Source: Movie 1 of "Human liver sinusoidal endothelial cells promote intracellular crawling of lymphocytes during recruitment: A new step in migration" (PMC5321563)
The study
The authors grow primary human hepatic sinusoidal endothelial cells (HSECs), isolated from liver tissue, as a monolayer in a flow chamber, treat them with inflammatory cytokines, perfuse human lymphocytes over them and image how the lymphocytes interact with the endothelium.

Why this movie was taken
It is live confocal imaging of lymphocytes on an HSEC monolayer stimulated with TNFα (probably without IFNγ), under continuous flow at a shear stress of 0.05 Pa. HSECs are prelabelled with CellTracker Green CMFDA, a cytoplasmic dye (green); lymphocytes are prelabelled with CellTracker Violet BMQC (blue). Single merged panel, 512 by 512 pixels, 50 frames. No clock or scale bar is visible in the frames supplied, and the frame interval is not stated.

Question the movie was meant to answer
How do lymphocytes behave on this cytokine-treated monolayer under flow, and how does the endothelial cytoplasm look while they are there?

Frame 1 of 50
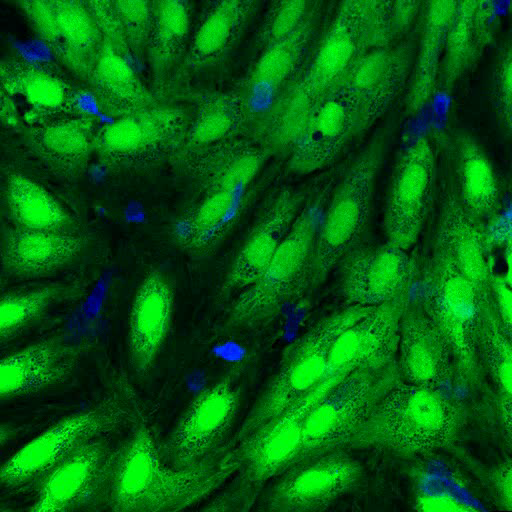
Human hepatic sinusoidal endothelial cells (HSECs) line the liver's low-shear blood channels, where lymphocytes leave the circulation to reach the tissue. In other work, TNFα drives NF-κB signalling in endothelium and raises ICAM-1 and VCAM-1, which lymphocyte integrins grip; arrested cells then crawl and may cross at junctions or through the endothelial cell body. This movie asks which of these behaviours follows under gentle flow, and whether the endothelial cytoplasm changes around the lymphocytes.

The HSECs are spread and elongated, many lying roughly parallel. CellTracker Green is brightest over their thick nuclear regions and faint in their thin margins, so dark areas need not be gaps. Small unlabelled spots around the nuclei are probably vesicles or lipid droplets that exclude the dye.

Lymphocytes are already on the monolayer. Several have left the rounded form of circulating cells: one in the close-up is compact with a pointed end, its neighbour is irregular, and another is drawn out along an HSEC nucleus, suggesting firm adhesion and polarisation. Some are vivid and others dim, through uneven dye loading or different depth. Where lymphocyte and HSEC signals overlap, one view cannot tell whether the lymphocyte lies above, beneath or inside the endothelial cell. Movement cannot yet be judged.

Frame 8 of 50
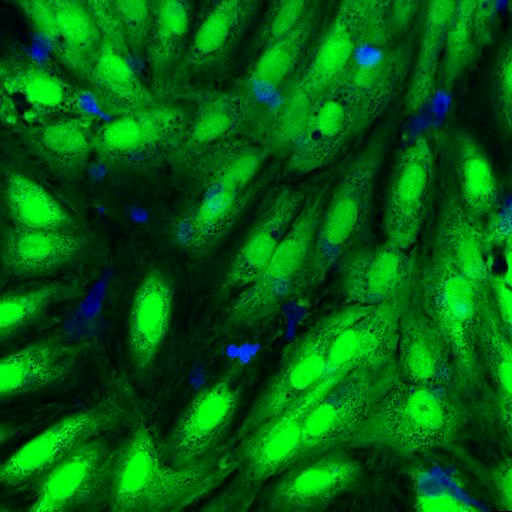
The lymphocytes are now clearly crawling rather than merely stuck. The brightest one in the close-up rounds up, then pushes out lobes and shifts about half a cell length toward its forked neighbour, as expected if actin-driven protrusion and myosin contraction work against integrin grip. Another, dimmer cell has slipped along an HSEC nucleus to its far end. Their differing directions argue against simple drag by the flow. Several others, including the tailed cell in the upper left, barely move, so adhesion is not equally productive.

The cell that lay along an HSEC nucleus has become rounder and now overlaps that nucleus, and its CellTracker Violet signal has fallen by about a third, while a stationary lymphocyte nearby keeps its signal. It may be leaving the focal plane, for example by sliding beneath the HSEC, or spreading thinner; the frames cannot separate these.

A vivid, rounded lymphocyte appears beside an HSEC nucleus in the last two frames, small at first, then full-sized. It was probably just captured from flow, though a cell entering the focal plane would look similar.

The HSECs keep their shape and dye, with no new gap opening around the crawling cells. Whether any lymphocyte has crossed remains unresolved.

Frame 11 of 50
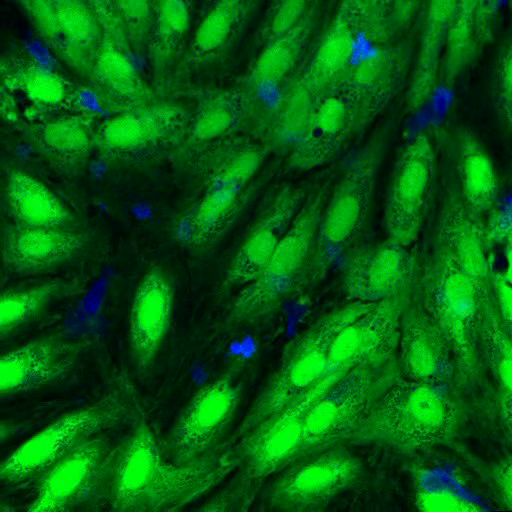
The lymphocyte that recently appeared beside an HSEC nucleus is now changing from a rounded cell into a spread, crawling one. Over these three frames it sprouts several pointed lobes and edges toward that nucleus, which fits a captured cell gaining integrin grip and restarting actin protrusion, and makes recent arrest from flow more likely.

Other lymphocytes remodel more than they travel. The brightest cell gathers into rounded lobes and shifts only slightly. The cell over an HSEC nucleus spreads a lobed edge toward the neighbouring nucleus and keeps fading, to about half its starting signal, so it may be thinning out or moving out of the focal plane. The tailed cell's trailing process shortens a little as its body stays put; this could be early myosin-driven retraction, but the field also loses some focus here.

A faint lymphocyte-like patch shows in one frame over the thin endothelial region and is gone in the next, probably a cell passing in flow or touching without arresting. Another faint rounded cell shows at the end, so its attachment is unproven.

The HSECs keep their shape and dye, and their dye-free vacuoles persist. No crossing is demonstrated.

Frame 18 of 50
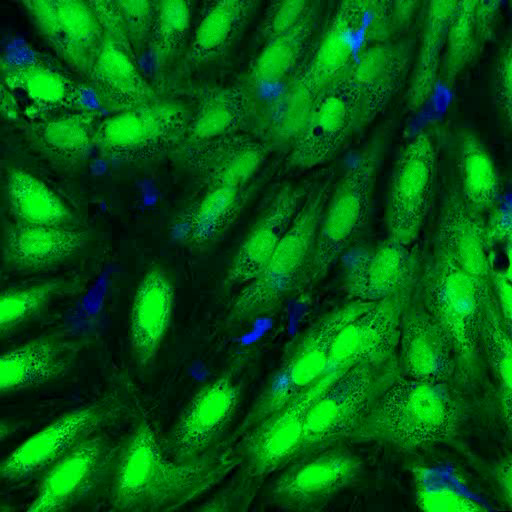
Several lymphocytes now move from changing shape to travelling, and the brightest shows the steps. It draws its lobes in to become compact, then pushes out on the side facing its forked neighbour and ends elongated, displaced that way with a thin tail behind. This fits actin-driven protrusion at a front, with the rear still gripping and probably awaiting myosin-driven retraction.

The recently arrived lymphocyte trades its lobes for long, thin processes while its body reaches over the edge of the HSEC nucleus. Its displayed signal blends there with the endothelial dye, so the cells overlap, but above or below cannot be decided. The cell over another nucleus has moved to its opposite end, and one on the thin endothelium has also crawled. The forked and tailed cells hardly move, so motility differs between cells sharing the same flow.

A new lymphocyte signal appears beside an HSEC nucleus in the last frame, through capture or focus. The HSECs stay spread and dye-filled, with no gap opening beneath the crawlers.

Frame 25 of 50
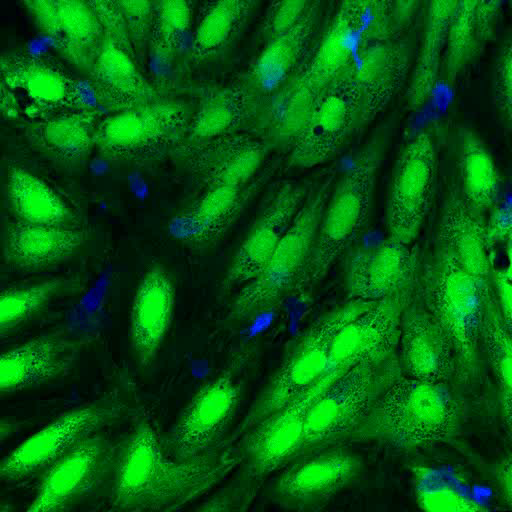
The brightest lymphocyte completes one crawling step and then gives it up. Up to frame 22 its broad front advances and its rear is pulled after it, which supports the rear retraction proposed earlier, probably by myosin contraction as integrin grip releases. From frame 23 the front withdraws instead, while a thin process stays out behind, and the body slides back as a compact oval. The front has therefore collapsed, an early loss of polarity whose trigger is not visible.

The lymphocyte that had crept down from an HSEC nucleus now meets a second, dim one that has sat at the thin end of that HSEC since the start. Their signals touch by about frame 20 and then merge into one body, so the two cells can no longer be told apart. The merged signal is mottled among the dye-free vacuoles, so it overlaps the HSEC at close range, but above, beneath or inside is undecided. Other lymphocytes move onto or alongside nuclei in different directions, again unlike passive drag.

The signal that appeared beside a nucleus at frame 18 is gone one frame later, so that was not stable arrest. A faint patch on the thin endothelium also lasts one frame. A vivid lymphocyte newly seen beside the brightest HSEC persists for two.

The HSECs keep their shape and most of their dye, with no visible gap opening.

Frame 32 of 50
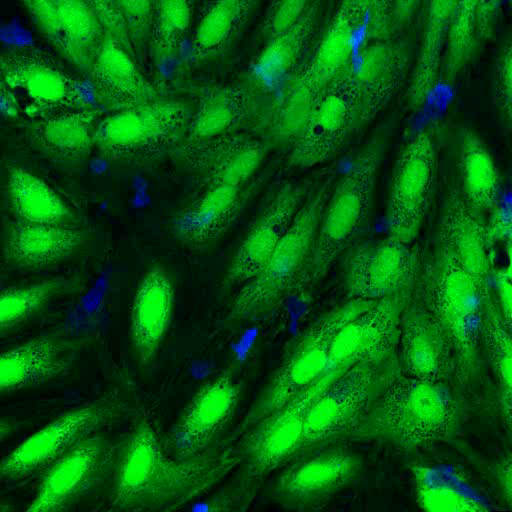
The brightest lymphocyte now carries its reversal through. It regrows a thin process on the side where its tail had been, lengthens along that axis, then shifts its body that way by about one cell length, while the end facing the forked neighbour keeps drawing in. The old rear has probably become the new front as actin assembly switched ends. The merged lymphocyte signal over the vacuole-rich cytoplasm also turns back, spreading from the thin end of that HSEC toward its nucleus. It stays mottled, so its depth is still undecided.

Elsewhere, one lymphocyte crawls toward the upper-left edge and broadens, another becomes two-lobed, and the branched one straightens alongside its HSEC nucleus. The forked and tailed cells stay put.

The vivid lymphocyte beside the brightest HSEC leaves that spot after frame 26. A vivid rounded cell lies farther along the lower border in frame 28 only, and from frame 29 one creeps along the lower edge in the same direction. These could be one lymphocyte that lost its grip, tumbled and re-arrested, or separate cells. Another vivid cell on the left also shows in frame 28 alone, probably a brief contact from flow.

The HSECs keep their outlines and most of their dye, with no visible opening around these cells.

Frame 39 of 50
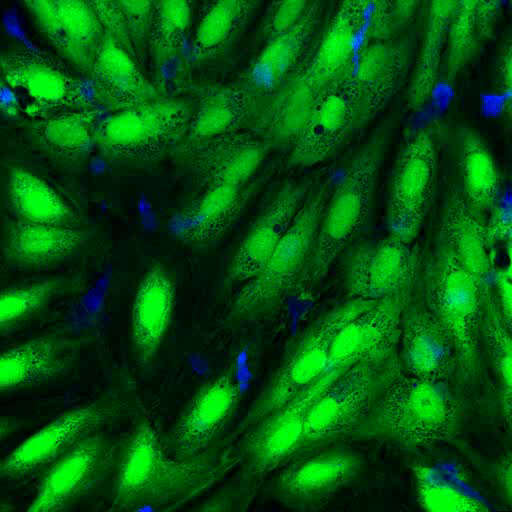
The brightest lymphocyte turns its reversal into a sustained crawl. It spreads a broad front away from the forked neighbour with its thin rear trailing, then narrows along the margin of the next HSEC and displaces its body about another cell length. That supports a true switch of polarity, probably with actin assembly at the new front and myosin emptying the rear.

The merged lymphocyte signal over the vacuole-rich cytoplasm turns again, extending past the thin end of that HSEC. Another, mottled beside an HSEC nucleus on the right, appears to cross to the neighbouring HSEC and reach its nucleus, so endothelial borders need not stop crawling. A further dim cell, which had crossed from another HSEC, moves onto the tip of an elongated one. A small dim lymphocyte also appears at the side of the HSEC next to the brightest lymphocyte in frame 37 and slips onto it. A vivid, angular lymphocyte enters from the right edge, already spread.

The forked cell remains anchored. The HSECs keep their outlines; their thin margins are beginning to look dimmer across the whole field, not just near lymphocytes, which points to bleaching or focus. Overlap still does not prove transmigration.

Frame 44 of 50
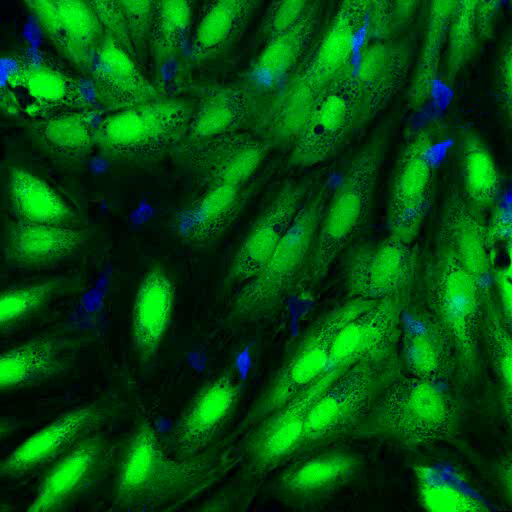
The lymphocyte that entered from the right edge now shows the clearest persistent migration so far. It keeps a broad front and a narrow tail behind while its body crosses the thin endothelium over several frames, passes an almost stationary lymphocyte and reaches the flank of an elongated HSEC. This fits stable polarity, with actin assembly in front and a myosin-rich uropod behind. Flow could assist it, but a dim lymphocyte on that same HSEC is working its way across in nearly the opposite direction.

The brightest lymphocyte's sustained crawl ends: it draws in the end that had been leading and becomes a short, pointed cell. The merged signal that had extended past the thin end of its HSEC pulls back onto the vacuole-rich cytoplasm, and another lymphocyte on the right leaves a nucleus for that cell's far end. The small dim lymphocyte that slipped onto an HSEC comes off its other side onto thin endothelium and rounds up, probably after passing over or under that cell.

The forked cell stays anchored. The HSECs keep their outlines even where the newcomer makes contact. Their dye signal is falling over the whole field, most in the thin margins, so this is probably bleaching or a focus shift rather than a response to lymphocytes. No crossing is demonstrated.

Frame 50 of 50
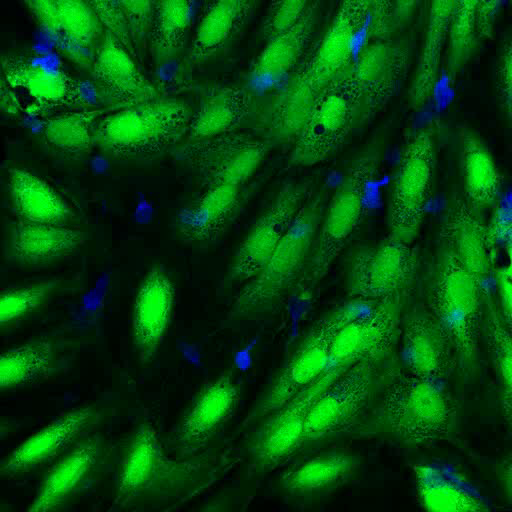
The lymphocyte that entered from the right crosses the nuclear region of an elongated HSEC and comes off its far side. Its broad front leads and its narrow tail briefly lingers over the nucleus before pulling free, supporting stable polarity, probably with a myosin-rich uropod. The front then turns along the next HSEC, as if following its margin. During the overlap the lymphocyte stays vivid and the HSEC dye under it dips by less than about a tenth relative to its surroundings, so the lymphocyte does not push the cytoplasm aside. That fits passage above or beneath the HSEC better than through it.

A second lymphocyte passes across a nucleus on the left, and a third crawls from one HSEC onto the tip of its neighbour. The dim, mottled cell on the first HSEC emerges at its flank as a smooth body, having crossed that HSEC the opposite way from the newcomer; its mottling probably came from overlap with vacuole-rich cytoplasm. The brightest lymphocyte rounds up with a thin tail; the forked cell stays anchored.

The endothelial dye keeps fading everywhere, most in the thin margins, which suggests bleaching or a focus shift. The movie ends with active, varied crawling over an HSEC layer with no visible new gaps; transmigration remains unproven.

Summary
TNFα is known to raise adhesion molecules on endothelium, letting lymphocyte integrins resist flow. In this movie lymphocytes adhere to and crawl over a spread HSEC layer; actin pushing in front and myosin pulling in the rear probably drive them. Only frame numbers are available, so speeds are unknown.

Lymphocytes are already attached at frame 1. A new one appears by frame 8, sprouts lobes by frame 11, becomes branched by frame 25 and straightens beside a nucleus by frame 39, consistent with capture followed by spreading. The brightest lymphocyte moves toward its forked neighbour until frame 22, then withdraws its front, slides back and crawls away by frame 39, and stalls by frame 44. An angular lymphocyte enters by frame 39, travels about six cell lengths and crosses an HSEC nuclear region by frame 50. A dim one travels almost five cell lengths the other way during the whole movie, passing from one HSEC across another. The forked cell stays anchored throughout. HSECs keep their outlines. Their mean dye signal falls by about a quarter, mostly after frame 36 and most strongly in thin margins, across the whole field, which suggests bleaching or a focus shift.

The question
The movie answers most of it. It clearly shows adhesion, shape change and crawling in differing directions, not simple drift with flow (frames 8–50), with reversal (frames 23–39), persistent migration (frames 39–50) and movement between neighbouring HSECs (frames 32–39 and 44–50). T cells on ICAM-1 can crawl against flow (PMC6527389), but the flow direction is not given here.

The endothelial cytoplasm is hardly disturbed. Under lymphocytes the dye typically dips by only about 2%, and only about 1% of lymphocyte footprints lose more than a quarter of it. In the study's companion movie with TNFα plus IFNγ, about 40% of footprints do, seen as sharp dye-free holes around crawling cells. So lymphocytes here do not carve through the cytoplasm as they do there. The file order and the matching endothelium-only movie support TNFα alone as the treatment, although one movie of each kind and no unstimulated control cannot prove the cytokine is the cause. Without depth, above and beneath cannot be separated, and no crossing is demonstrated. A cytoplasmic dye also cannot show junctions.

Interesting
First, the brightest lymphocyte swaps front and rear between frames 23 and 39. It may be responding to local adhesion or chemokine patches, or repolarising spontaneously. I am confident of the reversal, not its cause. Imaging labelled actin and myosin, with ICAM-1 or chemokine receptor blockade, would test this.

Second, a lymphocyte lying vividly along an HSEC nucleus at frame 1 loses about half its signal by frame 10 as it moves over that nucleus. It then joins a second dim lymphocyte, and the merged, mottled signal stays at that HSEC's thin end to frame 50. It might have slid beneath the HSEC, but thinning, focus or dye loss could also dim it. Confidence is high for the fading and low for the location. Fast z-stacks with an HSEC membrane marker, then electron microscopy, would decide.

Third, the intact cytoplasm here contrasts with the holes under TNFα plus IFNγ. Earlier work links lymphocyte movement from one sinusoidal endothelial cell directly into the next to IFNγ (PMC6681381), so IFNγ may make HSECs permissive for entry. Confidence is moderate for the contrast and low for the cause. Adding IFNγ to matched HSEC cultures, with and without receptor blockade, and measuring dye displacement would test it.

